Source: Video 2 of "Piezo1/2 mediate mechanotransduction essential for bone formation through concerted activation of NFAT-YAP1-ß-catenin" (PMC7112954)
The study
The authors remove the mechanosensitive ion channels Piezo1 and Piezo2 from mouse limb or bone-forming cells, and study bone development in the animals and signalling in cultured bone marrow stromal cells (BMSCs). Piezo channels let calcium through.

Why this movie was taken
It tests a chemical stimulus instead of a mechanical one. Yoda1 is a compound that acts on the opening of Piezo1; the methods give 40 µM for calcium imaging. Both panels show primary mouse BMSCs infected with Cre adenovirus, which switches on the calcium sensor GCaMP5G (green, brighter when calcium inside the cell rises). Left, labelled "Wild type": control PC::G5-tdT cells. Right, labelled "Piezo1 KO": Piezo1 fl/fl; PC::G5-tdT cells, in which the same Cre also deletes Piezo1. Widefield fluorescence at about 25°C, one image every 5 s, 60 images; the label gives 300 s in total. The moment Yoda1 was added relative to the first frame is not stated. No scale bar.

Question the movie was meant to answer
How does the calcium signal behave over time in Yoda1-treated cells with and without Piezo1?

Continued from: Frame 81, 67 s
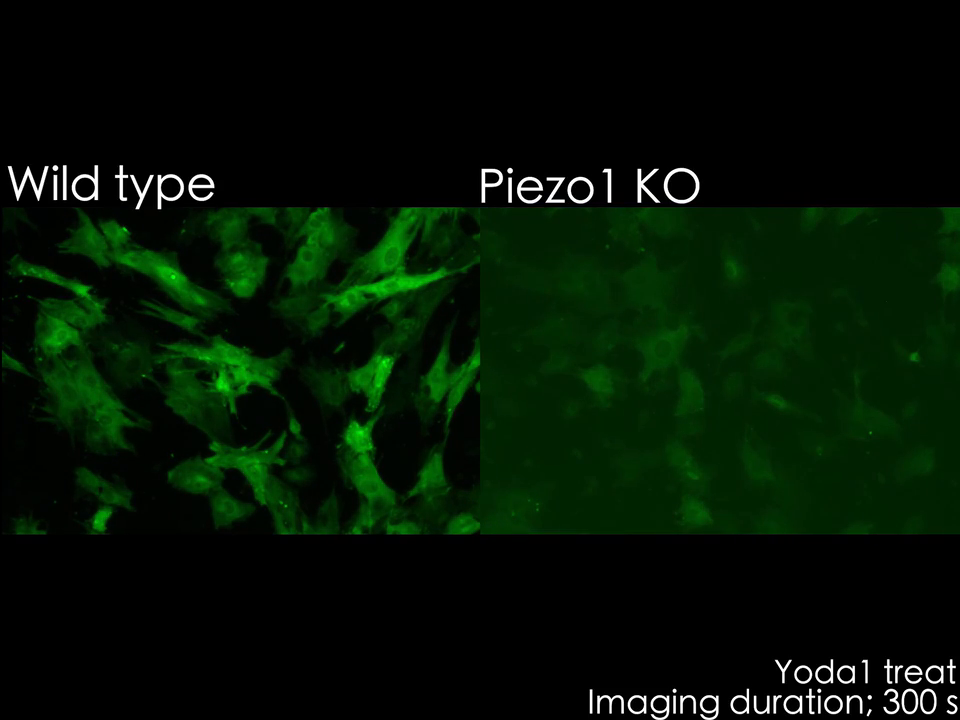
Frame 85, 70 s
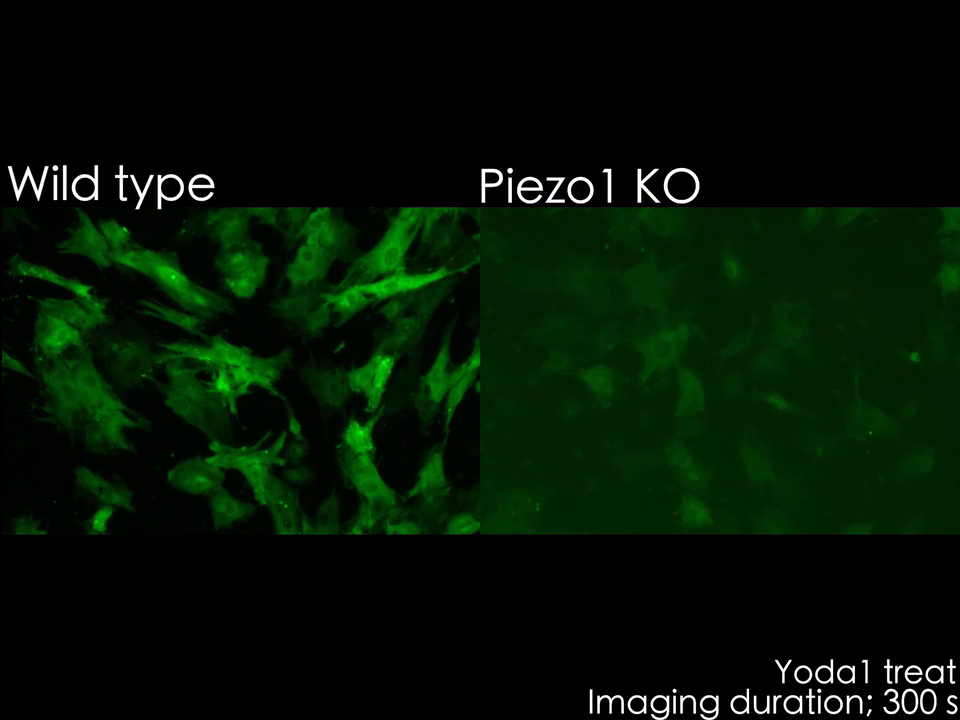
Neither culture shows a calcium response over these 3 s. Wild-type stromal cells hold GCaMP5G level in their bodies and processes, so calcium entry and removal remain balanced, and Yoda1 produces no new surge through Piezo1.

Knockout cells also show no rise. The stellate cell, its compact neighbour and the tapered cells keep their shapes and most of their contrast. Fine bright grains soften in several of them at the last moment, including the cells below the stellate one, while their broader cytoplasmic signal barely changes. Calcium clearance should dim the sensor throughout a cell's cytosol rather than mainly erase its small details, so a slight loss of focus or image compression is more likely. The interval is shorter than the 5 s sampling and leaves the genotypes no better separated.

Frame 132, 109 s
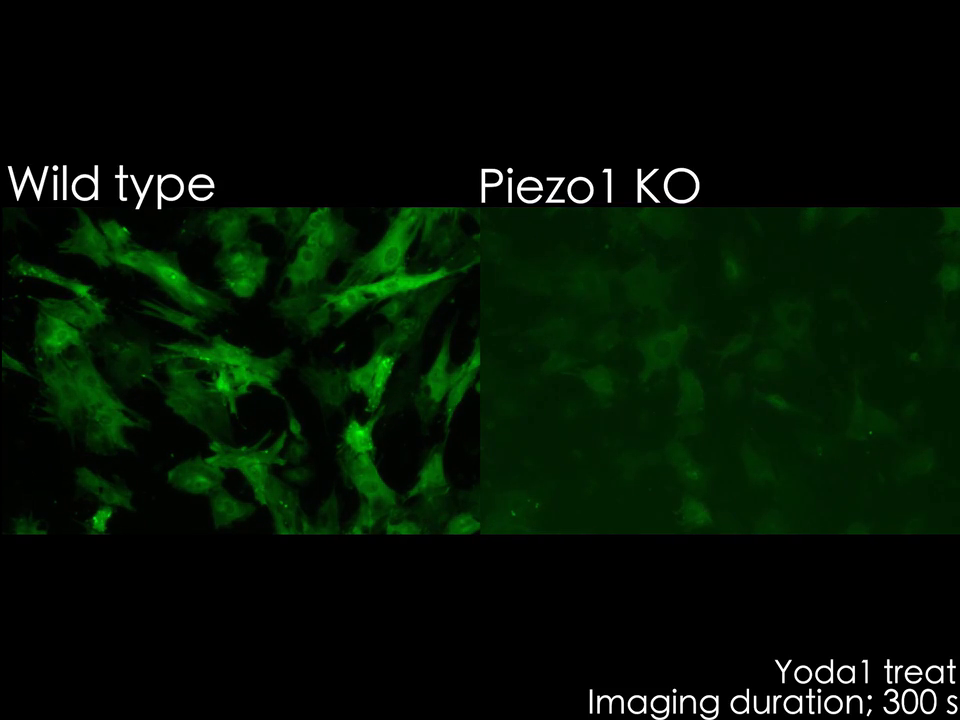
Wild-type stromal cells still hold raised calcium nearly level for these 39 s: GCaMP5G falls only about 3% through their bodies and processes, without a surge, wave or return to the dim first level. Such stability in so many cells argues against a brief store-release spike now being cleared and fits Piezo1 held open by Yoda1, with entry balanced by pumps. If calcium is high enough to saturate part of the sensor, small changes could be hidden. The sensor in a slender cell near the culture's edge becomes more granular, perhaps as vesicles or calcium-loaded organelles take shape.

Knockout cells show no coordinated rise. The stellate, tapered and triangular cells fade slowly, mostly as bleaching would produce. The small compact body near the far edge loses about half its signal, mainly between 75 and 85 s, so its brightening was transient, lasting about a minute. It could be a rounded cell with a Piezo1-independent calcium transient, but a loose fragment leaving focus is as likely. By 90 s a pinpoint spot appears over the dim ringed cell, too small and abrupt to be a cytosolic rise.

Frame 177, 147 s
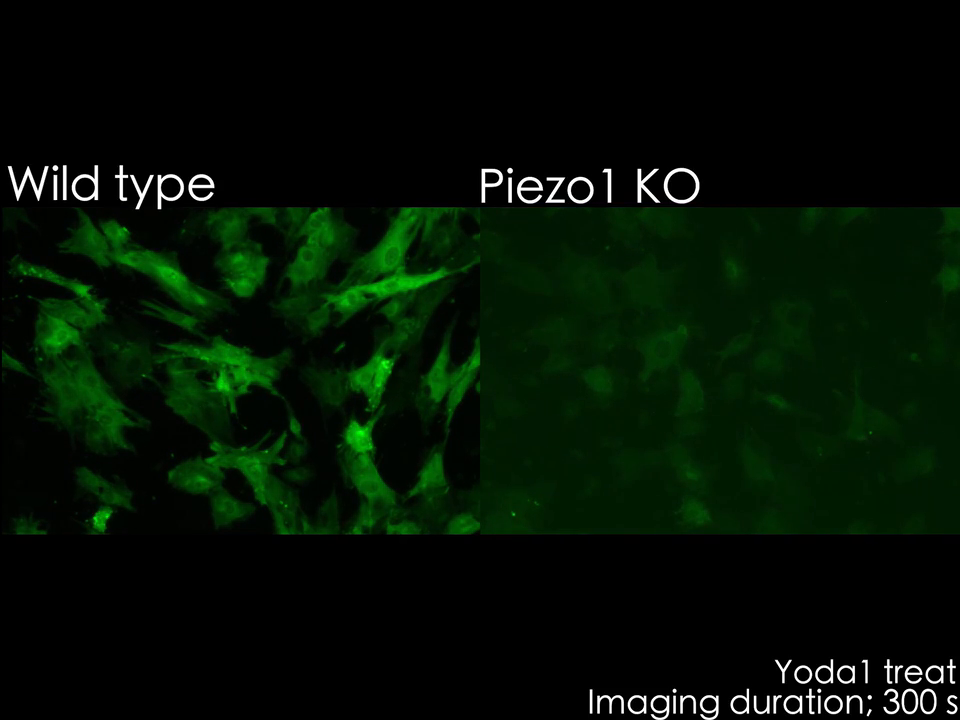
Wild-type stromal cells hold raised calcium through about half the recording, still roughly 1.8 times the first GCaMP5G level, with no wave or oscillation and only about 2% loss here. One cell now changes shape. The bright wedge-shaped cell just above the gap begins to draw back from its neighbour at about 125 s, and by 145 s a dark hole separates them. Calcium can drive such retraction by activating myosin through calmodulin and by loosening adhesions, so sustained Piezo1 entry could contribute, but ordinary retraction during migration would look alike. The rest of the culture keeps its outlines.

The slender cell near the edge is more granular, and beads appear along the retracting cell's tail, which may be vesicles or thinning of the process.

Knockout cells show no coordinated rise. The stellate cell, its compact neighbour and the tapered cells lose a little signal gradually, and bleaching or fading background still fits best. No knockout cell visibly pulls away from a neighbour here.

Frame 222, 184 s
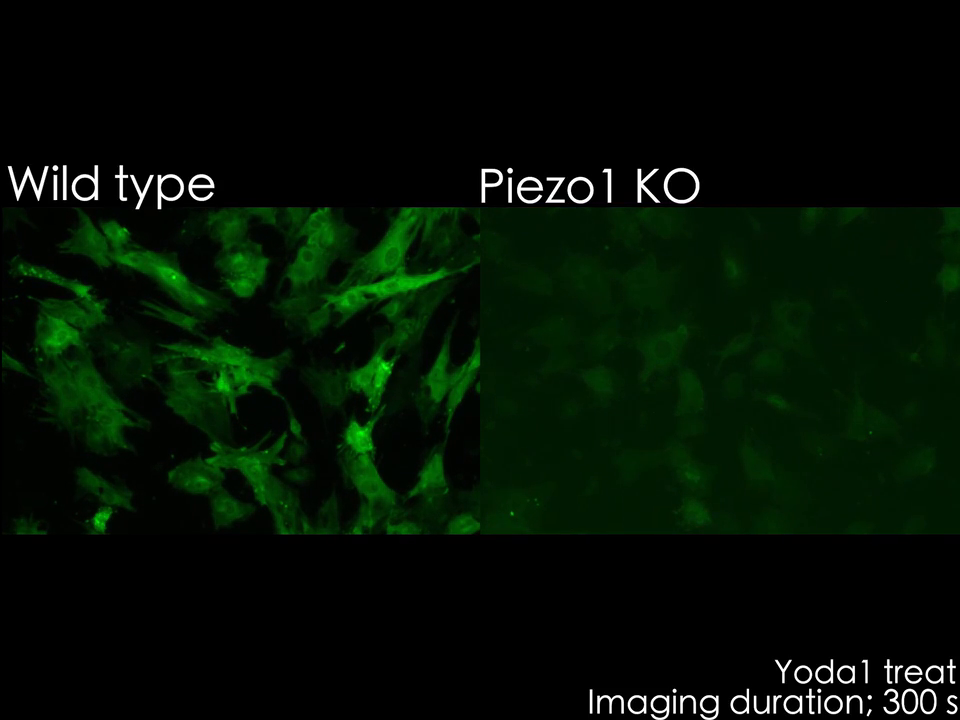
The wedge-shaped wild-type cell keeps retracting from its neighbour: the hole between them widens and darkens, and thin strands remain at its sides, as retraction fibres would. Its calcium sensor stays bright at the withdrawing end, though a thickening edge would also look brighter.

Across the wild-type culture, GCaMP5G now falls faster, by about 6%, without a wave or rebound. Bleaching should be quickest at first, so an accelerating loss suggests that calcium is also beginning to decline, as Piezo1 entry wanes or pumps gain ground. Cells do not fade equally, from almost nothing to about 10%, which points the same way. Calcium falling out of the sensor's saturated range could give such a late start.

In one elongated cell a pinpoint spot brightens within one image at 170 s and persists, while the cytoplasm around it does not. Calcium entering through Piezo1 should spread beyond such a point, so a vesicle or sensor aggregate is more likely.

Knockout cells show no rise, and the stellate and tapered cells fade slightly further.

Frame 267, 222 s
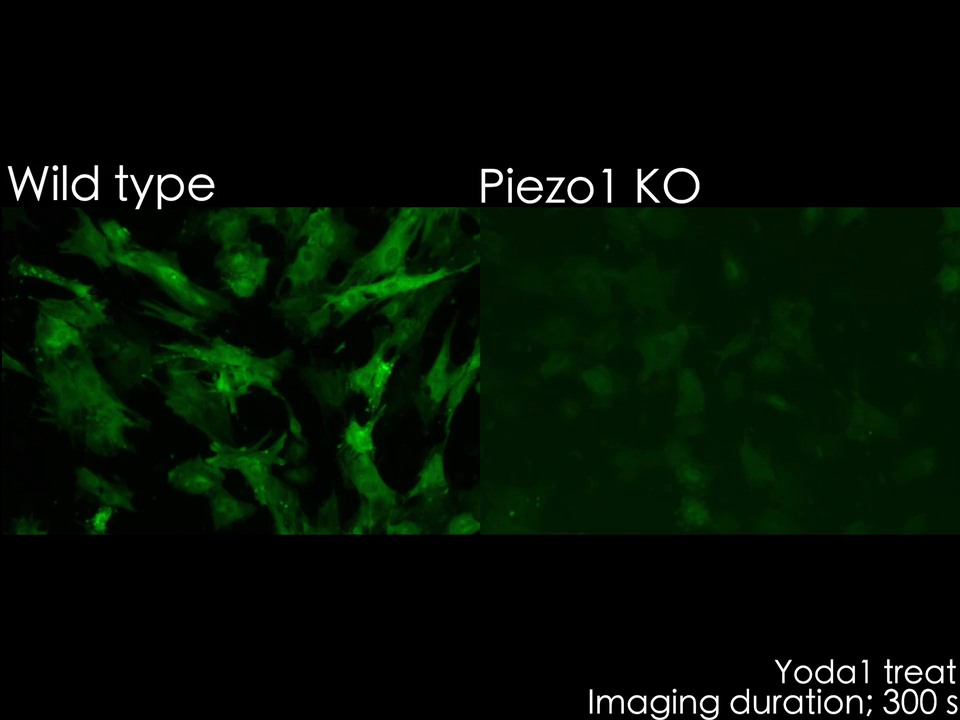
Wild-type stromal cells lose calcium signal slowly, about 6% over this interval, with no surge, wave or oscillation, yet remain well above the level of the first image. Bright and dim cells keep their rank. Bleaching contributes, but the loss is faster than in the first two minutes, so a gradual fall in calcium is probably part of it.

The wedge-shaped cell continues to withdraw from its neighbour, and the hole between them is now fully dark and bordered by thin strands. The spiky end of the polygonal cell below it dims a little while keeping its spikes. Shape change therefore stays confined to these neighbours, which suggests local contraction or migration rather than a culture-wide reaction to the drug.

The pinpoint spot in the elongated cell persists to about 210 s and then fades gradually, while the cytoplasm around it barely changes, as a vesicle or aggregate bleaching or drifting out of focus would.

Knockout cells show no coordinated rise. The stellate cell's nuclear ring becomes hard to see as it and its neighbours soften, so bleaching or slight defocus is more likely than clearance in that cell alone.

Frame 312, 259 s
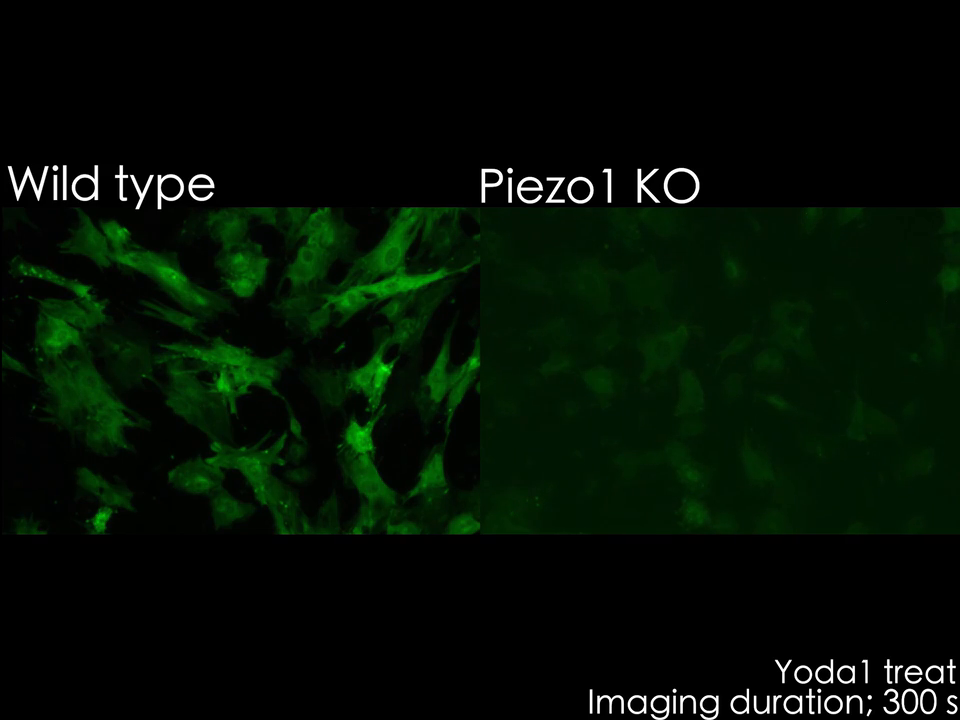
Wild-type stromal cells continue to lose GCaMP5G signal slowly, about 4% here, with no wave or oscillation, and most remain about one and a half times as bright as in the first image. If Yoda1 is sustaining Piezo1 entry, the pumps are containing it, and entry may be waning.

One cell does retract. The wedge-shaped cell above the gap has pulled further from its neighbour, leaving a wide hole crossed only at its edge by thin strands, and its tail toward the cell below is beaded. Sustained calcium could drive this through myosin, but most equally bright cells keep their outlines, so raised calcium alone does not seem sufficient. The absence of general rounding or blebbing argues against damaging calcium overload across the culture.

Knockout cells show no rise. The stellate and tapered cells dim a little further, while the triangular cell keeps a recognisable edge. A pinpoint spot over the dim ringed cell fades by about 240 s without any change in the cell body, more like a particle or vesicle leaving focus than a calcium event.

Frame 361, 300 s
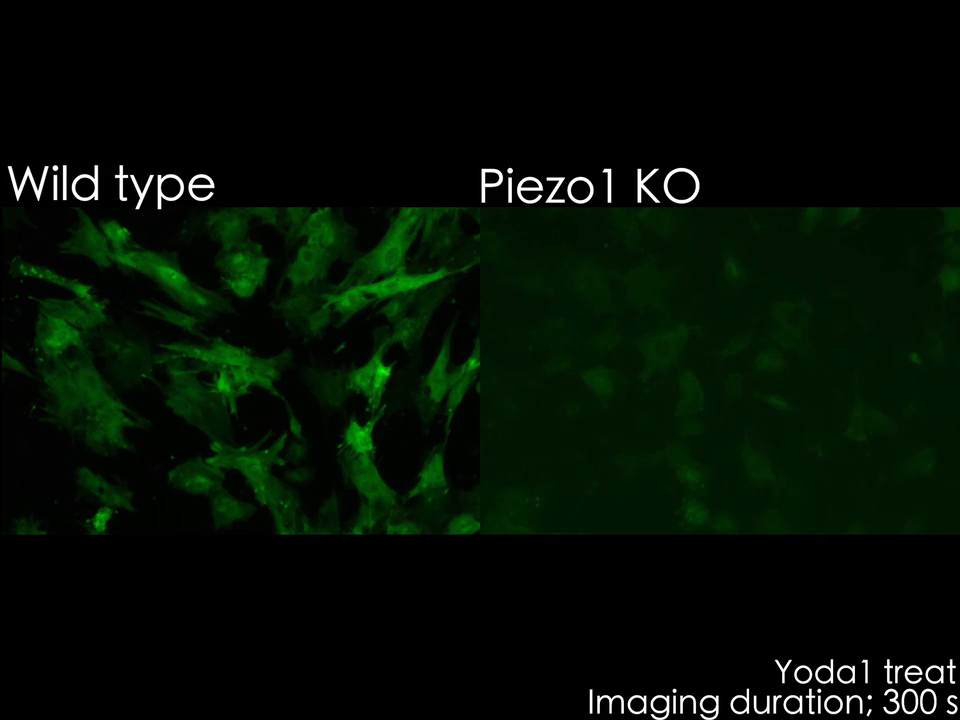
Wild-type stromal cells end the recording still raised, typically about 1.45 times the first GCaMP5G level, after a further fall of about 6-7%. From its peak the population has lost nearly 30%, most of it in the second half, and individual cells range from no loss to about 40%. Bleaching alone should start fastest and act evenly, so calcium probably declines slowly too. The wedge-shaped cell finishes clearly withdrawn from its neighbour, with its bright end compacted.

Knockout cells show no coordinated rise and end at less than half their starting signal above background. The small compact body near the far edge brightens again from about 270 s and changes outline, but no spread cell around it follows. A second brightening of the same body could be repeated calcium transients without Piezo1 in a rounded cell, or a moving particle.

Over five minutes, wild-type cells roughly double their signal by 5-20 s and hold most of it; knockout cells do not. That pattern fits Yoda1 sustaining Piezo1 entry against the pumps, although the moment of drug addition is unmarked and one field per genotype is shown.

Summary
Piezo1 admits calcium across the stromal cell membrane, while plasma-membrane and ER pumps remove it. From other work, Yoda1 stabilises the open channel and slows its inactivation (PMC4456433), so GCaMP5G should rise and stay up when entry outpaces removal. Wild-type cells were dim to moderate at 0 s and brightened together by 5 s, most reaching about twice the first level by 20 s. They stayed near 1.9-fold at 60 s and 1.8-fold at 145 s, without waves or oscillations, and ended near 1.45-fold at 300 s. The loss was faster in the second half, which bleaching alone does not predict, so calcium probably declined as well. Edges sharpened with the step, but refocusing would not by itself raise the total light from the cells by three quarters.

Two neighbouring wild-type cells departed from this. One end of the cell beside the gap lagged, nearly doubled between 5 and 40 s, and became compact and spiky. The wedge-shaped cell above it withdrew from its neighbour from about 125 s to the end.

Knockout cells showed no coordinated rise. The signal between them nearly tripled at 5 s, then fell. Above that background, some cells lost half their signal within 15 s, a few gained, and nearly all were lower by 300 s.

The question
The movie answers this largely. Cells with Piezo1 show a population-wide rise between 0 and 5 s that lasts minutes. Cells without it show only scattered, individual changes and then decline. That fits Yoda1 raising calcium through Piezo1 and sustaining it. The comparison with the study's fluid-shear recording helps: there both genotypes jump within one image, knockout cells fall back within about 10 s, and wild-type cells within about 35 s. An early jump alone is therefore not specific to Piezo1; the lasting, shared plateau is the stronger evidence here. Limits remain: drug addition is unmarked, the baseline is one image, the knockout background could distort small responses, and one field per genotype cannot separate channel loss from sensor expression. The plateau may also include secondary routes, since store-operated entry adds to the Yoda1 response in human endometrial stromal cells (PMC8998223).

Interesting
1. The wedge-shaped wild-type cell retracts steadily from about 125 s, opening a hole bordered by thin strands, and its neighbour's end becomes spiky by 40 s. Calcium-driven actomyosin contraction could do this, but equally bright cells keep their shape. I am confident of the shape changes and unsure of their cause. Test with tdTomato as a volume reference, calcium-free medium, blebbistatin and vehicle controls.

2. A slender wild-type cell at the culture's edge becomes progressively granular from the first minute, and beads form along the retracting cell's tail. Sensor in vesicles, membrane damage or local calcium stores could explain this. I am moderately sure of the grains, but not that they report calcium. Test with lysosomal and ER markers and a viability dye, with and without Yoda1.

3. Knockout cells diverge early: neighbours rise and fall in opposite directions, a tapered cell declines over about a minute, and a compact body brightens from 20 to 85 s and again after 270 s. Purinergic or store-derived calcium, or Piezo2, is possible; a recent preprint reports weak Yoda1 action on Piezo2 (PMC13192943). Confidence is low, because haze and focus changed. Test with vehicle addition, apyrase, store depletion, Piezo1/Piezo2 double deletion and single-cell confirmation of deletion.

